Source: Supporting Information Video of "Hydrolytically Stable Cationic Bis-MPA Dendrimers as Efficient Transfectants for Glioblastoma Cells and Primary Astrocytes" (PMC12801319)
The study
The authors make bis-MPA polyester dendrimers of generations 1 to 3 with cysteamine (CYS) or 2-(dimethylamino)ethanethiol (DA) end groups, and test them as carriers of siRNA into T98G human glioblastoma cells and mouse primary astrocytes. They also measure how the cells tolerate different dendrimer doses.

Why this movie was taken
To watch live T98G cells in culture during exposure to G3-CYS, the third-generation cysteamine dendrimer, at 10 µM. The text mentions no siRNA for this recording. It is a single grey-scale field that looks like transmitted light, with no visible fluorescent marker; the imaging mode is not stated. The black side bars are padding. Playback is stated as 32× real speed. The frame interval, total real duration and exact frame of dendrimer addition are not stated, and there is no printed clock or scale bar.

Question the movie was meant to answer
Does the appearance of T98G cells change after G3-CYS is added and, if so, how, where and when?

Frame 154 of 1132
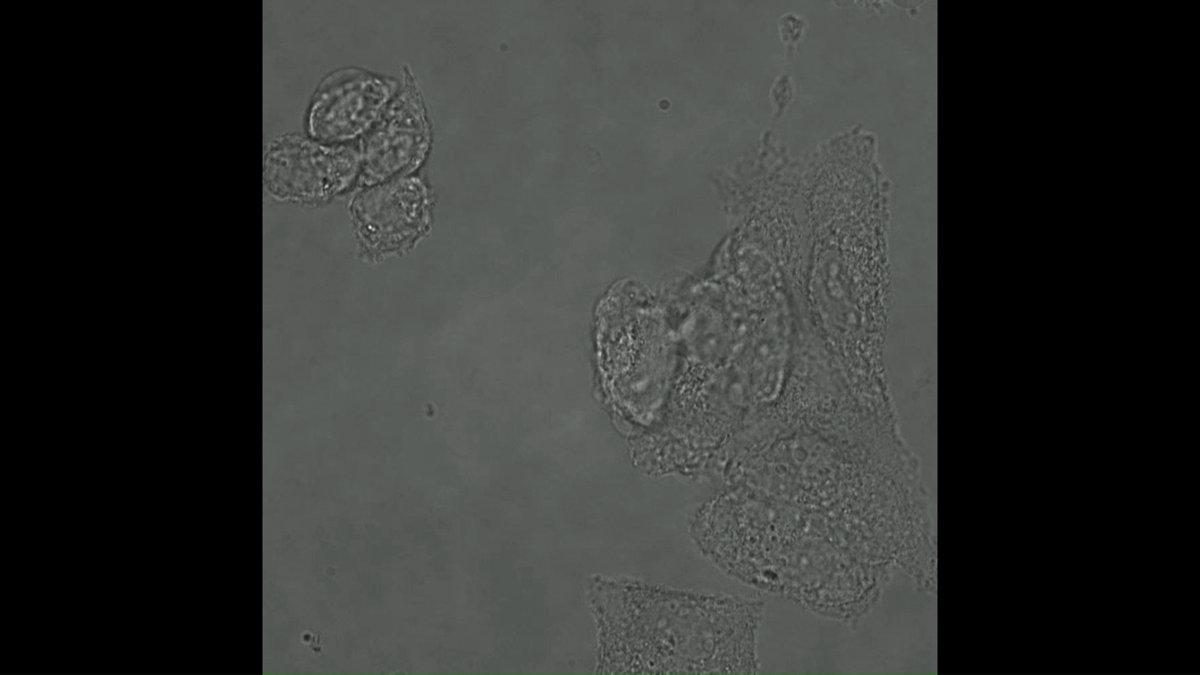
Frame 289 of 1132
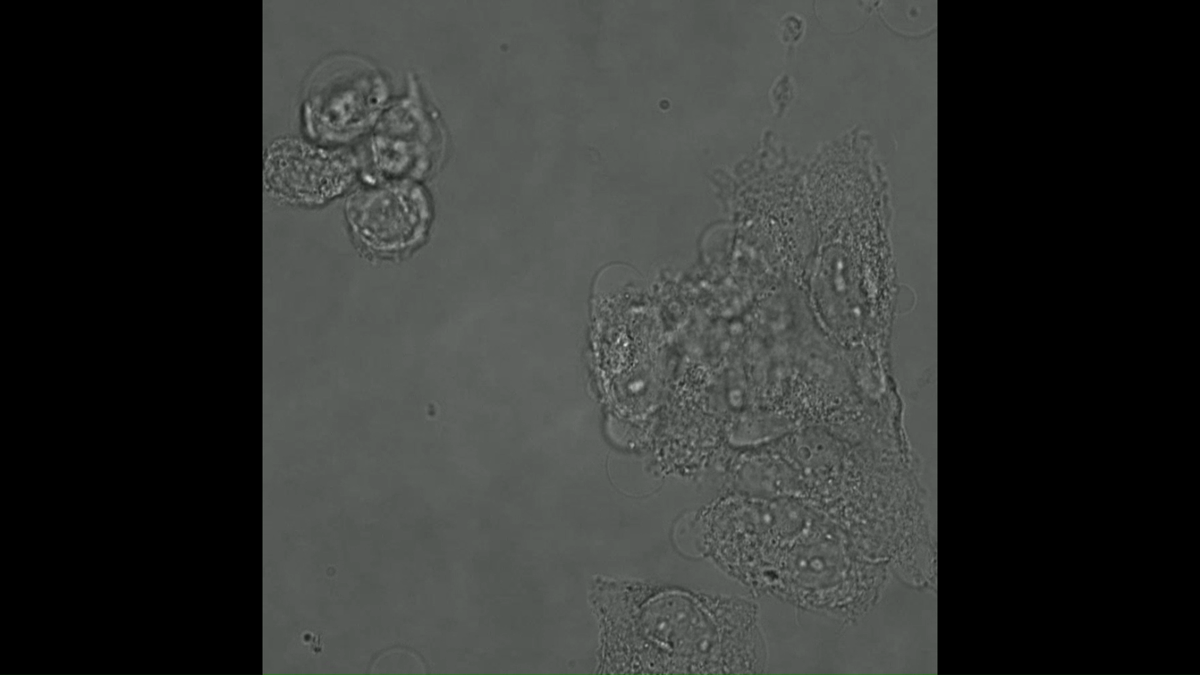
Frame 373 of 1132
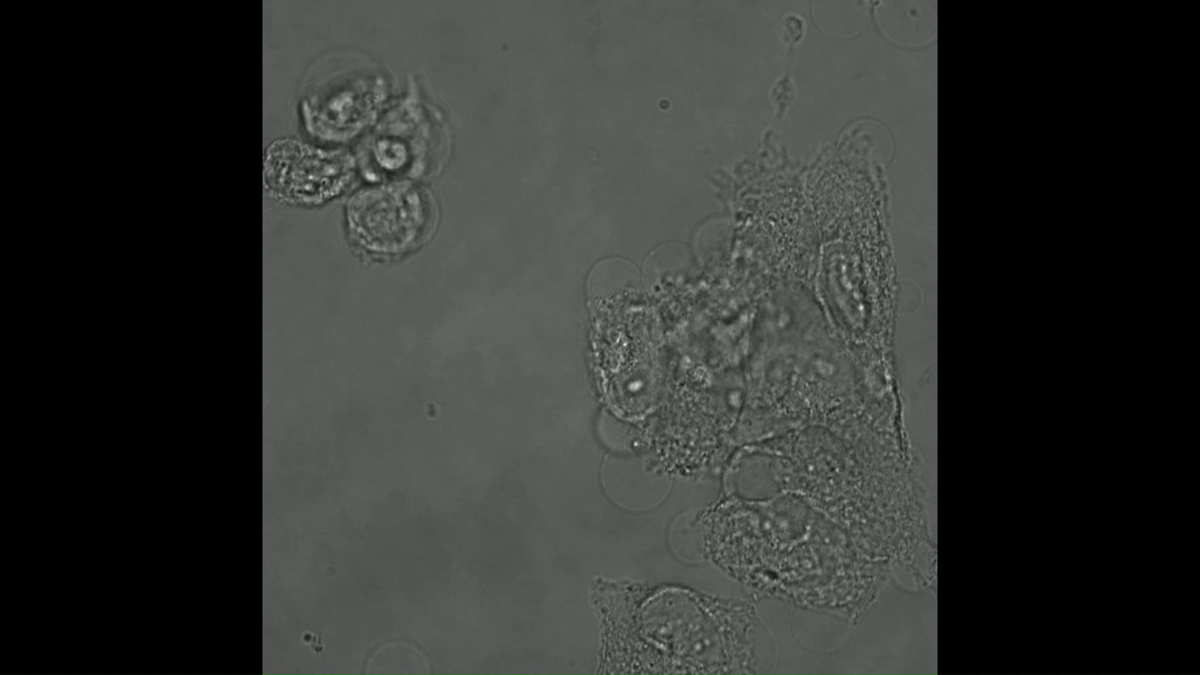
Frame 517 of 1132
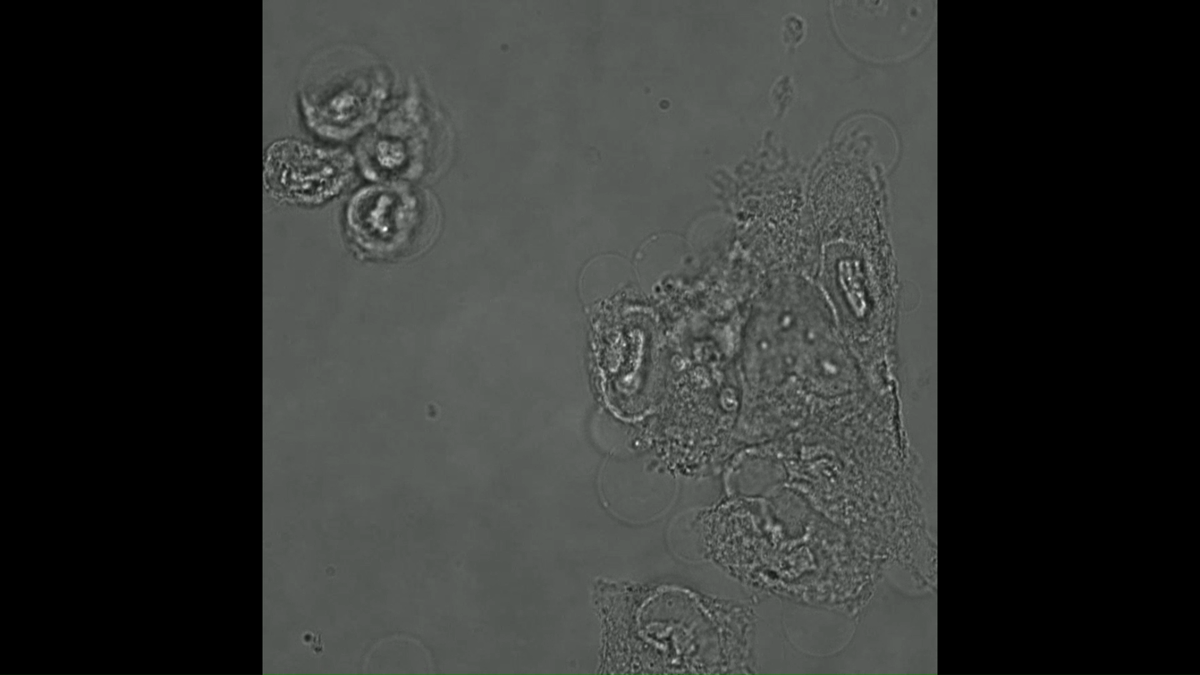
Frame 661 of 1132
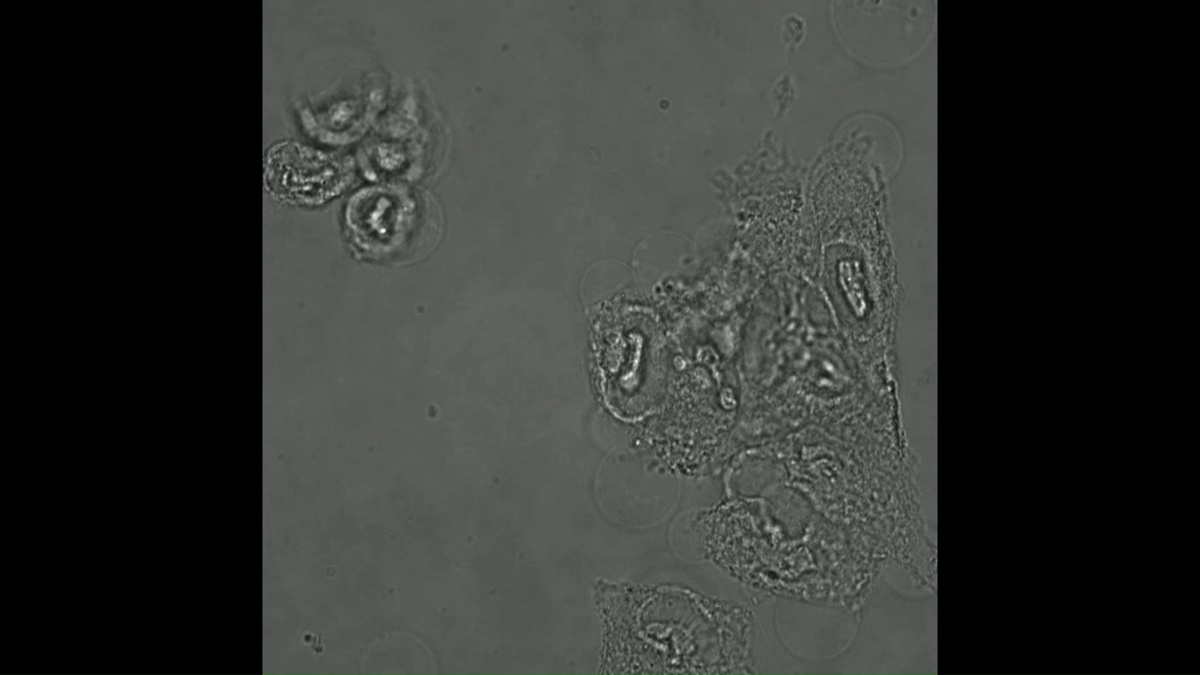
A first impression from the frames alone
Nuclei pass through two opposite phases: clearing with bright nucleolus-like spots, then abrupt collapse of the contents. Seen: smooth nuclear areas with a few bright nucleolus-like spots become distinct at about frames 154-356. Each nucleus then collapses into a dense mass, crescent or folds at its own time, the large cell last at about 530-590. Known: chromatin packing depends on divalent cations and ATP. Inference: an early dilute or swollen state gives way to condensation when a threshold in cations, ATP or bound polycation is crossed. A clear intermediate followed by fast collapse is more specific than simple swelling death.

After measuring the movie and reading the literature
Nuclei of dendrimer-killed cells show spots, then condense
In one movie of glioblastoma cells killed by a positively charged dendrimer, bright nucleolus-like spots sharpened before the nuclear contents drew together in all five nuclei where both steps could be timed, but the drawing-together was slow and nothing shows the nuclei were swollen or diluted beforehand.

The tests that the first reader's mechanism needs cannot be run on this movie: it carries no label for DNA, lamina, calcium, ATP, dye entry or dendrimer, and has no untreated control. What remains is morphology in one field.

T98G cells given 10 uM G3-CYS die by membrane failure, as the source paper reports. The paper does not describe the nuclei. In all five nuclei where both steps could be timed, a bright nucleolus-like spot reached half its rise before the surroundings changed most: frames 193 and 383 in the elongated cell, 257 and 473 in the compact, 237 and 347 in the lower-right, 193 and 359 in the bottom, 427 and 547 in the large cell. Stationary debris stayed sharp, so the microscope did not drift out of focus, although local lifting of cells could still brighten the spots.

The rest of the claim is weaker. The change is not abrupt: both tracked dense edges slow down over about 100-150 frames. Clearing is not general: texture fell in two of five nuclear patches, was flat in one and rose in two. An expanded phase was not shown. In the bottom cell a boundary moved outward, but contents moved inward over the same frames; that is separation, in one cell of three measured, and the boundary may be a bleb. Other rims may be cell borders. Cytoplasm changes too, less in absolute size, but one patch by a similar ratio. Two rounded cells could not be timed.

The most economical reading is necrotic condensation in permeabilised cells. The nearest paper opened, PMC3694102, shows that chromatin condenses in permeabilised HeLa nuclei with magnesium, calcium or polyamines and in intact cells on ATP depletion. Pyroptotic macrophage nuclei also condense around membrane rupture (PMC6294780). Against a universal rule, photolysed glioma nuclei kept their shape at 3 min (PMC2939899). Direct dendrimer binding to chromatin remains possible; at a tolerated dose labelled dendrimer lay outside the nucleus, which does not settle the lethal dose. Which agent acts here, and whether a threshold exists, is untested.

What is left as new is small: the spots-first order and the separate timing of five unlabelled nuclei in dendrimer-killed cells. It is absent from the source text, Methods and figures read but belongs to a known kind of nuclear death. Chromatin and lamin reporters with dye entry and an untreated control would decide whether contents truly retract from the envelope.

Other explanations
1) Swollen/dilute chromatin followed by threshold collapse (first reader): about 0.1. For: spots lead in 5 of 5 nuclei and each nucleus has its own timing. Against: texture falls in only 2 of 5; no expansion was shown; outward and inward movements overlap in 1 cell; 2 of 2 tracked edges are slow. Needed and missing: labelled chromatin volume, ion or ATP signal.
2) Optical effect as the whole explanation (cells thickening, blebs over nuclei, local focus shift): about 0.15; likely contributes to the spot brightening. For: blebs and smooth domes grow at the same time. Against: debris stays in focus; dense edges move sideways by about 8-13 px.
3) Direct G3-CYS binding as the driver (a variant within the best explanation): about 0.15. For: PAMAM dendrimers condense DNA (PMC6271276, abstract only). Against but not decisive: labelled G3-CYS at tolerated 1 uM lay with mitochondria outside the nucleus at 6 h (Fig. 5C).
4) Apoptosis: below 0.05. Minutes by the paper's own clock, with membrane failure; no caspase test exists.

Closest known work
NEAREST: PMC3694102 (opened). Same: nuclear condensation in permeabilised or energy-depleted human cells, within 10 min for ATP depletion. Differs: labelled chromatin, defined cations, no dendrimer; no spots-first stage in the passages read. Left as new: only the unlabelled spots-first order and per-nucleus timing (5 nuclei) in dendrimer-killed T98G cells.
PMC6294780 (opened): pyroptotic macrophage nuclei round and condense around membrane rupture; different agent, 10-min sampling.
PMC2939899 (opened): fast photosensitiser necrosis of glioma cells; nuclei PI-positive yet retaining shape at 3 min, a partial counter-example.
PMC6271276 (abstract only): PAMAM dendrimers condense naked DNA.
PMC9359995 (abstract only): chromatin compaction before neuronal apoptosis, a different death.

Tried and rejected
Global focus drift as cause and duplicate frames: rejected. First control boxes in a check missed their targets or lay on a cell and were replaced in a check. One run failed for memory and was rerun. Raw texture SD rises too gradually to time condensation. Rounded cluster cells could not be timed. Automatic nuclear area was not attempted because outlines could not be told from cell borders and blebs. Time in seconds is not given because the playback rate could not be verified. Ten literature searches found no matching sequence in polycation lysis, which is weak evidence of absence.

